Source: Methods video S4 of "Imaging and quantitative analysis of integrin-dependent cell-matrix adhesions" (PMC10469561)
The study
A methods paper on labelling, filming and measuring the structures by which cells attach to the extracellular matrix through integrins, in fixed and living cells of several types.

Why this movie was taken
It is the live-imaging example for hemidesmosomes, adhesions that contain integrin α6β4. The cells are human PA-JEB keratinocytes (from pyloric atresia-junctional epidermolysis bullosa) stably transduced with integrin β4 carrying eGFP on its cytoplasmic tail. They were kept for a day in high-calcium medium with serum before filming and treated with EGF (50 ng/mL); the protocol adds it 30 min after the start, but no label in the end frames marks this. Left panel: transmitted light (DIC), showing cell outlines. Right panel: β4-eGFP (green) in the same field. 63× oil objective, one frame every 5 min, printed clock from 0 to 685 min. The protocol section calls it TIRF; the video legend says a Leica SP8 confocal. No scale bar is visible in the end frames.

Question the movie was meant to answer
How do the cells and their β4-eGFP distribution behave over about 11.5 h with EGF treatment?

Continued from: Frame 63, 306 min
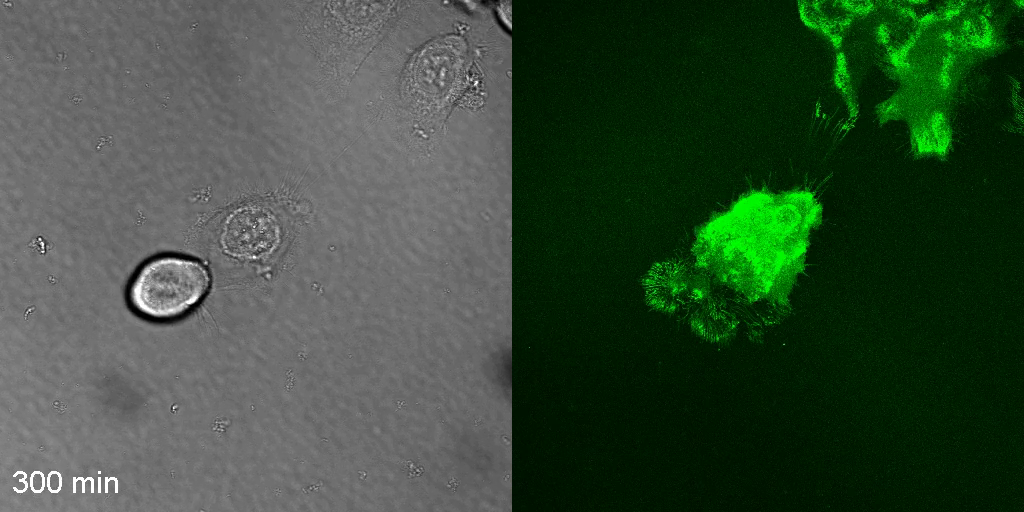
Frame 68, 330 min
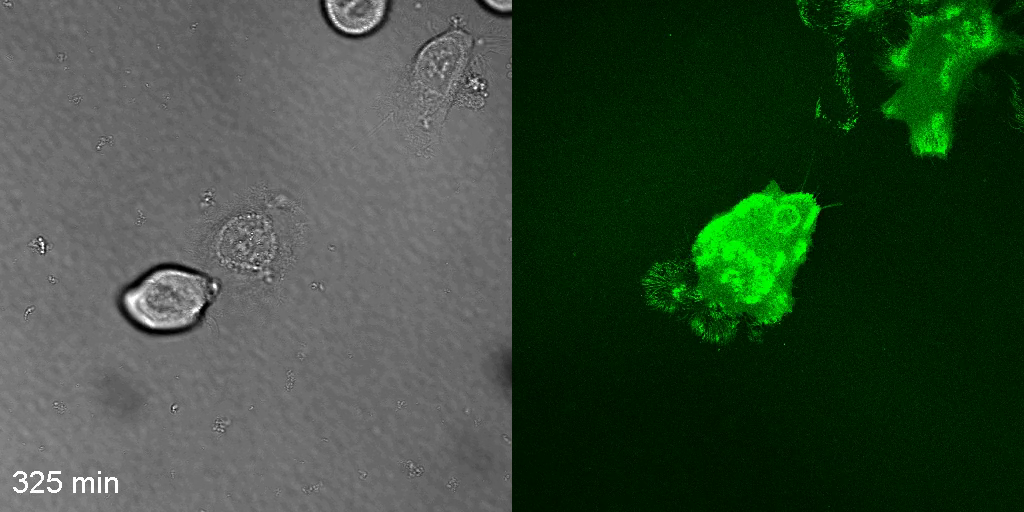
The migrating keratinocyte has paused and is consolidating its adhesions. Its outline and nucleus barely advance, while diffuse β4 resolves into bands along both flanks and coarse patches near the front; the ring at its rear sharpens in place. The brightest bands and patches fall on the lone cell's former clusters, more than expected from chance overlap. This strengthens the case for reclustering on retained sites about 5 h into EGF exposure, leaving a thin lamella without dense clusters outside them.

A colony cell rounds abruptly between 310 and 315 min on the clock, probably through contraction or mitotic entry. Its strand loses diffuse membrane β4 and becomes a track of spots, while the long fibres at its end shrink away. The strand therefore probably was this cell's process: its membrane withdrew, leaving β4 puncta on the matrix or in residual fibres.

The lone cell elongates, tapers and forms blebs facing its neighbour from 310 min, suggesting cortical contraction. Its β4 footprint keeps its outline but fades slowly. With no cleavage furrow visible, my mitosis reading is now less secure; prolonged contraction, perhaps contact-related, remains plausible.

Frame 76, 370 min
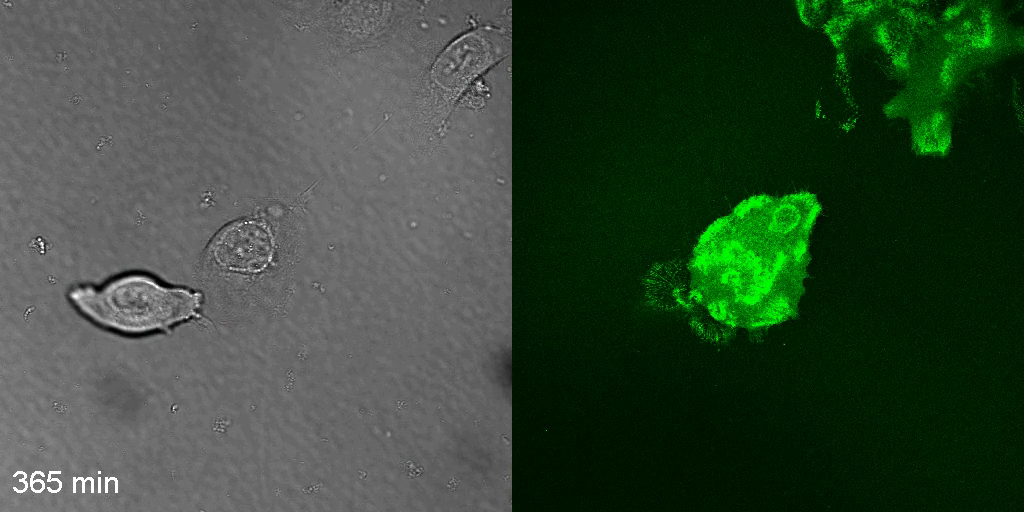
The lone keratinocyte changes from an oval to a spindle without dividing. It stretches and, mainly from 350 min on the clock, pushes a tapered protrusion away from its neighbour. Its centre shows only a vague, whorled texture, so I can't tell a re-formed nucleus from chromosomes: prolonged contraction, perhaps contact-related, and a long mitotic arrest both remain possible. No β4 clusters appear under the new tip, which may still be above the imaged plane or held by other adhesions. Its old radial β4 streaks thin out, with bright spots remaining beside the contact.

The colony cell that rounded near 315 min shrinks and then flattens between 345 and 365 min, and diffuse β4 returns to the upper part of its punctate strand. It is probably respreading over retained attachments. A half-hour of rounding suits mitosis, and another dark-rimmed body seems to touch it as it flattens, but that lies at the edge of view, so division is likely rather than proven.

The migrating cell remains parked: its ring and bands persist, short spikes flicker at its margin, and a lamella fills its concave flank. Hemidesmosome-like clusters therefore remain stable more than 5 h into EGF exposure.

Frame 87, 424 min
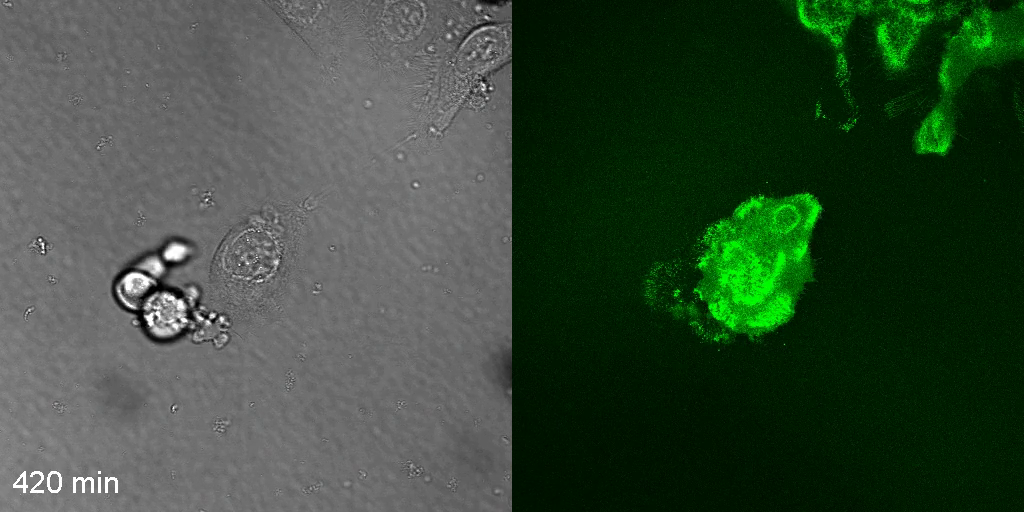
The lone keratinocyte breaks abruptly into two main bodies amid violent blebbing. Between 375 and 390 min on the clock, both protrusions shrink into blebbing lobes joined to a smooth oval body by narrow necks. The body then swings round, still single at 405 min; by 410 it has become two rounded, refractile bodies pressed together, with smaller bubbly lobes beside them. Two readings remain. Delayed cytokinesis would split the oval body this fast, while unequal lobes and blebs would suit apoptotic fragmentation, in which caspases typically drive actomyosin contraction; no chromosomes or death marker are visible. Its β4 footprint thins to scattered spots. Lost anchorage may have contributed, and EGF usually supports survival, but light damage is possible.

The migrating cell stays parked. Its margin beside the lone cell draws inward, leaving β4 puncta outside, while its ring and inner bands persist. It can therefore give up edge attachments selectively.

A colony cell withdraws its side lamella between 375 and 385 min, leaving parallel β4 fibres that last to 420 min. Its stalk narrows, yet its dense terminal cluster holds, again suggesting that weakly anchored membrane retracts first.

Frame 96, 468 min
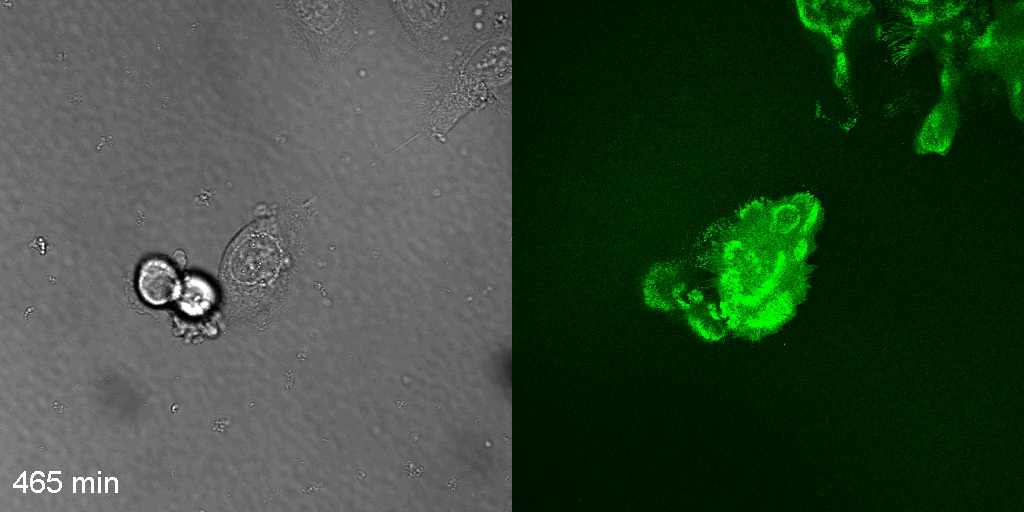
The lone keratinocyte now looks less like a dying cell. The two refractile bodies present since 410 min stay joined by a narrow neck; the outer one elongates near 430 min and both are round and similar in size by 465, while bubbly lobes remain beside them. From about 430 min its sparse old footprint refills with β4, roughly doubling in brightness by 465, and the brighter patches return where the original outer clusters lay. A faint thin rim appears around the outer body. Living membrane is probably re-adhering on retained laminin, so at least one body is alive. A delayed, blebbing division fits better than apoptosis, although no chromosomes are visible and a failing, fragmenting cell remains possible.

The parked cell keeps pulling in its flank on that side, leaving β4 puncta and a gap, while its rear ring and dense front patches hold. Small spikes form on its opposite flank.

A colony cell withdraws by 460 min, its compact β4 patch giving way to radiating streaks, probably retraction fibres. Its stalked neighbour keeps its terminal cluster, so adhesion remodelling stays local, more than 7 h into EGF exposure.

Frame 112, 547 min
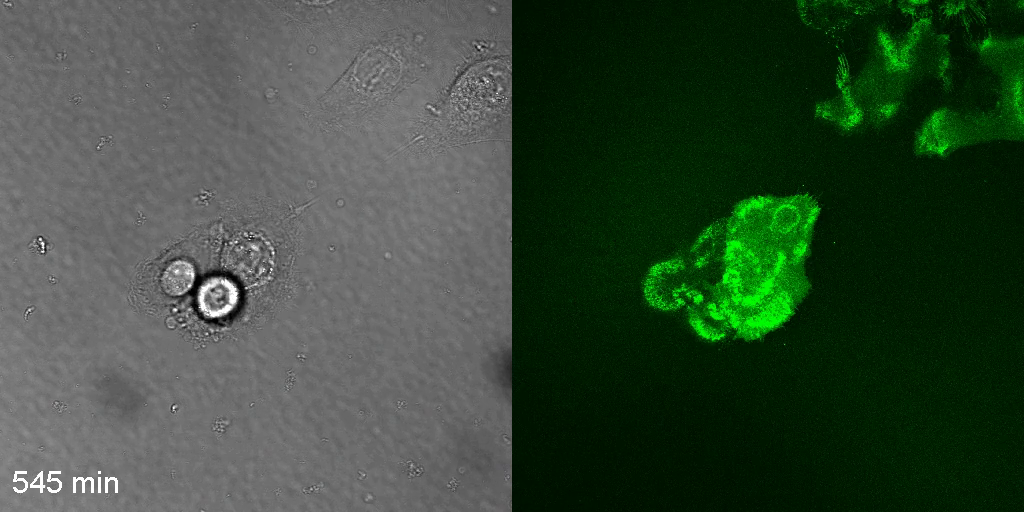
The lone keratinocyte is recovering attachment unevenly. A thin, ruffled lamella spreads around its outer body from about 480 min on the clock and is broad by 510, and from about 500 the body loses refractility. Diffuse β4 in the old footprint sharpens into grainy arcs and patches. This supports living membrane re-adhering, probably on retained laminin. The inner body stays round, so it may be a slower daughter, or a failing one; division remains likely but unproven.

A colony cell migrates into open space, its nucleus following. Its diffuse β4 lamella appears beside the punctate strand by 490 min and reaches the puncta at its end by 520. That end brightens into clusters, and from about 530 a patch forms where old β4 fibres lay. Adhesion remnants and laminin probably provide a ready-made track. Meanwhile the strand's rear frays into fibres.

Its neighbour replaces its narrow stalk with a broad side lamella while keeping its terminal cluster. The parked cell's free flank withdraws to short fibres between 505 and 520 min, then partly refills; its inner band thins, but its ring and front patches hold. More than 8 h into EGF exposure, β4 clusters are still being built as well as lost.

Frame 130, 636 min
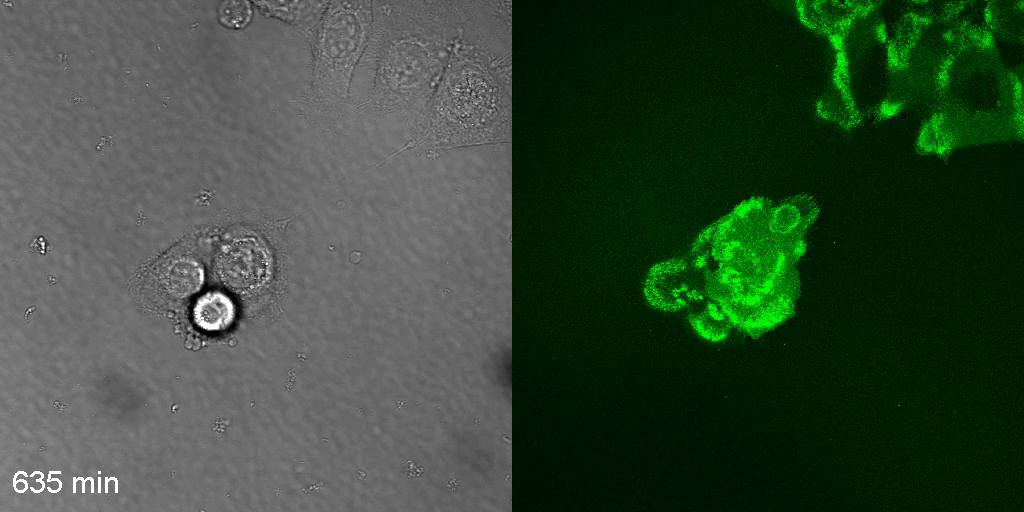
A colony cell is taking over a neighbour's adhesion track. Between 545 and 575 min on the clock, the neighbour withdraws the corner of its foot at the strand's end, leaving fine β4 fibres that dwindle to puncta by 605. Another cell, its nucleus following, advances beside the strand, which thickens into a continuous β4 band. By 635 the foot has refilled and a gap separates it from the neighbour's cluster. Retained laminin and α6β4 probably guide this reclustering.

The parked cell shifts its membrane toward the lone cell's outer body, filling that flank by 560, then withdraws around its old ring. By 635 the ring remains intact among fine, probable retraction fibres, again showing clusters outlasting the membrane around them.

The outer body flattens further over its steady β4 arcs. Its inner partner stays refractile and round about 225 min after the two bodies first appeared, so a failing or dying cell now seems likelier than a slow daughter.

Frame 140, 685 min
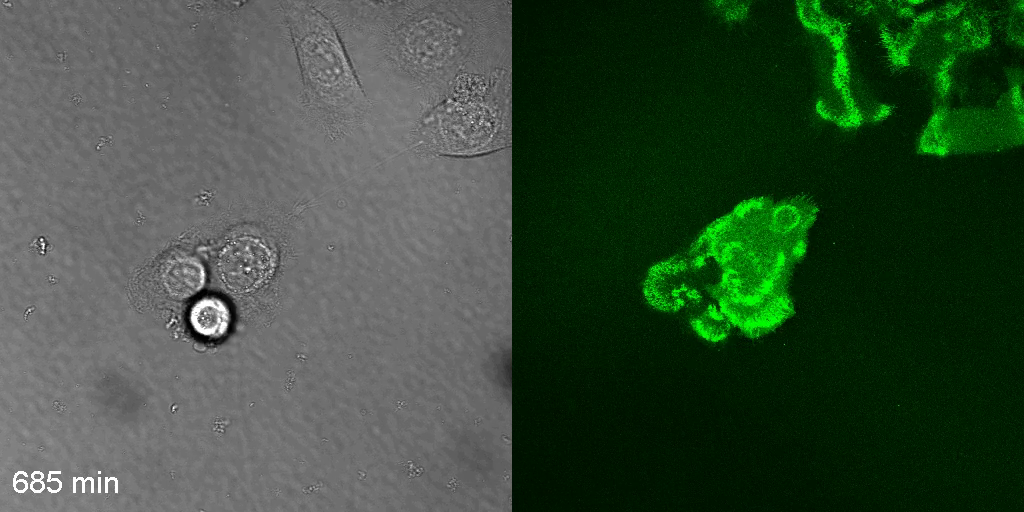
The colony's strand cell takes over another adhesion site as its neighbour lets go. The neighbour's β4 cluster there, which had built up from about 530 min and stood dense since about 565, breaks into streaks by 645 min on the clock and fades to fine fibres by 650, so an established cluster can come apart within about 15 min. The strand cell's diffuse lamella reaches the site by 660, where β4 begins to rise again, and a curved band is clear by 670 and bright by 685, giving its foot two arms. New clustering on retained laminin probably explains this.

The next colony cell draws its granular body toward its corner foot. The β4-poor area beneath it persists, and the gap toward the strand cell widens, while its corner foot and a strand of β4 remain.

The parked cell withdraws its bulging flank by 645, but its ring and inner bands persist. The outer body's arcs hold too, and its round partner still hasn't flattened, favouring failure.

After about 11 h of EGF, hemidesmosome-like clusters are turned over locally as cells move, not lost wholesale. Without an untreated control, EGF's share stays unknown.

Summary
These keratinocytes anchor to laminin-332 through α6β4 and, inside the cell, to keratin through plectin. Main β4 clusters held through the 30 min baseline and just after scheduled EGF, while lamellae ruffled and the lone cell's body was already drawing in around its nucleus. From about 95 min on the clock, colony cells rebuilt adhesions locally. One broke free at 280 min and settled where the lone cell had been.

The lone cell rounded by about 240-270 min, its clusters becoming radial streaks. Between 405 and 410 min it split into two round bodies, by division or fragmentation; one respread, the other stayed round.

The settled cell's "rear ring" lies exactly where the lone cell's tip ring was at 0 min. β4 brightened on that site and the adjoining old arc by 265-285 min, soon after the cell arrived, and its margin at 365 min follows much of the old outline. At 685 min two cells together rebuild nearly the whole original footprint. The colony's two-armed foot also reappears at its old site. Cells come and go, but adhesion sites persist, probably marked by deposited laminin.

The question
Partly answered. With EGF, cells retracted, migrated, rounded and respread, while β4 moved between dense clusters, diffuse membrane, retraction fibres and puncta. Little had changed by 35 min. Radial streaks replaced the lone cell's patches by 270 min; clusters were dense again by 365 min and remained so at 685 min. EGF therefore did not prevent hemidesmosome-like clustering or cause lasting loss. In growth-factor-deprived PA-JEB/β4 cells, 30 min of the same dose left hemidesmosomes fewer and more diffuse (PMC4651554); serum and high calcium may have blunted that here.

The movie cannot show that EGF caused these changes: there is no untreated control, the baseline is short and already active, few cells are seen and β4 brightness dips across the field at 20-30 min. Phosphorylation and plectin binding are not visible, and β4-eGFP alone does not prove mature hemidesmosomes.

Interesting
1. The migrating cell reproduces the lone cell's ring and outline (0, 365, 685 min). Laminin-332 may act as a matrix memory that places new clusters and confines the cell: in other work keratinocytes deposit it in patterns, and the deposited matrix holds cells firmly and slows their migration (PMC3341393). I am confident of the match, less so of the cause: left-behind integrin could contribute. Test with labelled laminin, two differently tagged β4 cell lines, and removal of the first cell.

2. Membrane withdraws past β4 clusters, leaving fibres and puncta that are later reoccupied (315-575 min); one cluster is lost and rebuilt by another cell at the same site within 50 min (635-685 min). Release may break membrane rather than the integrin-laminin bond. Moderately sure. Test with a membrane dye, correlative electron microscopy and β4 mutants that cannot bind plectin.

3. The lone cell's long rounding ends in an abrupt split at 405-410 min, with one body respreading on the old β4 sites and one staying round. This could be delayed division with one failing daughter, or fragmentation. Low confidence. Test with histone and caspase reporters, varying EGF and light dose.

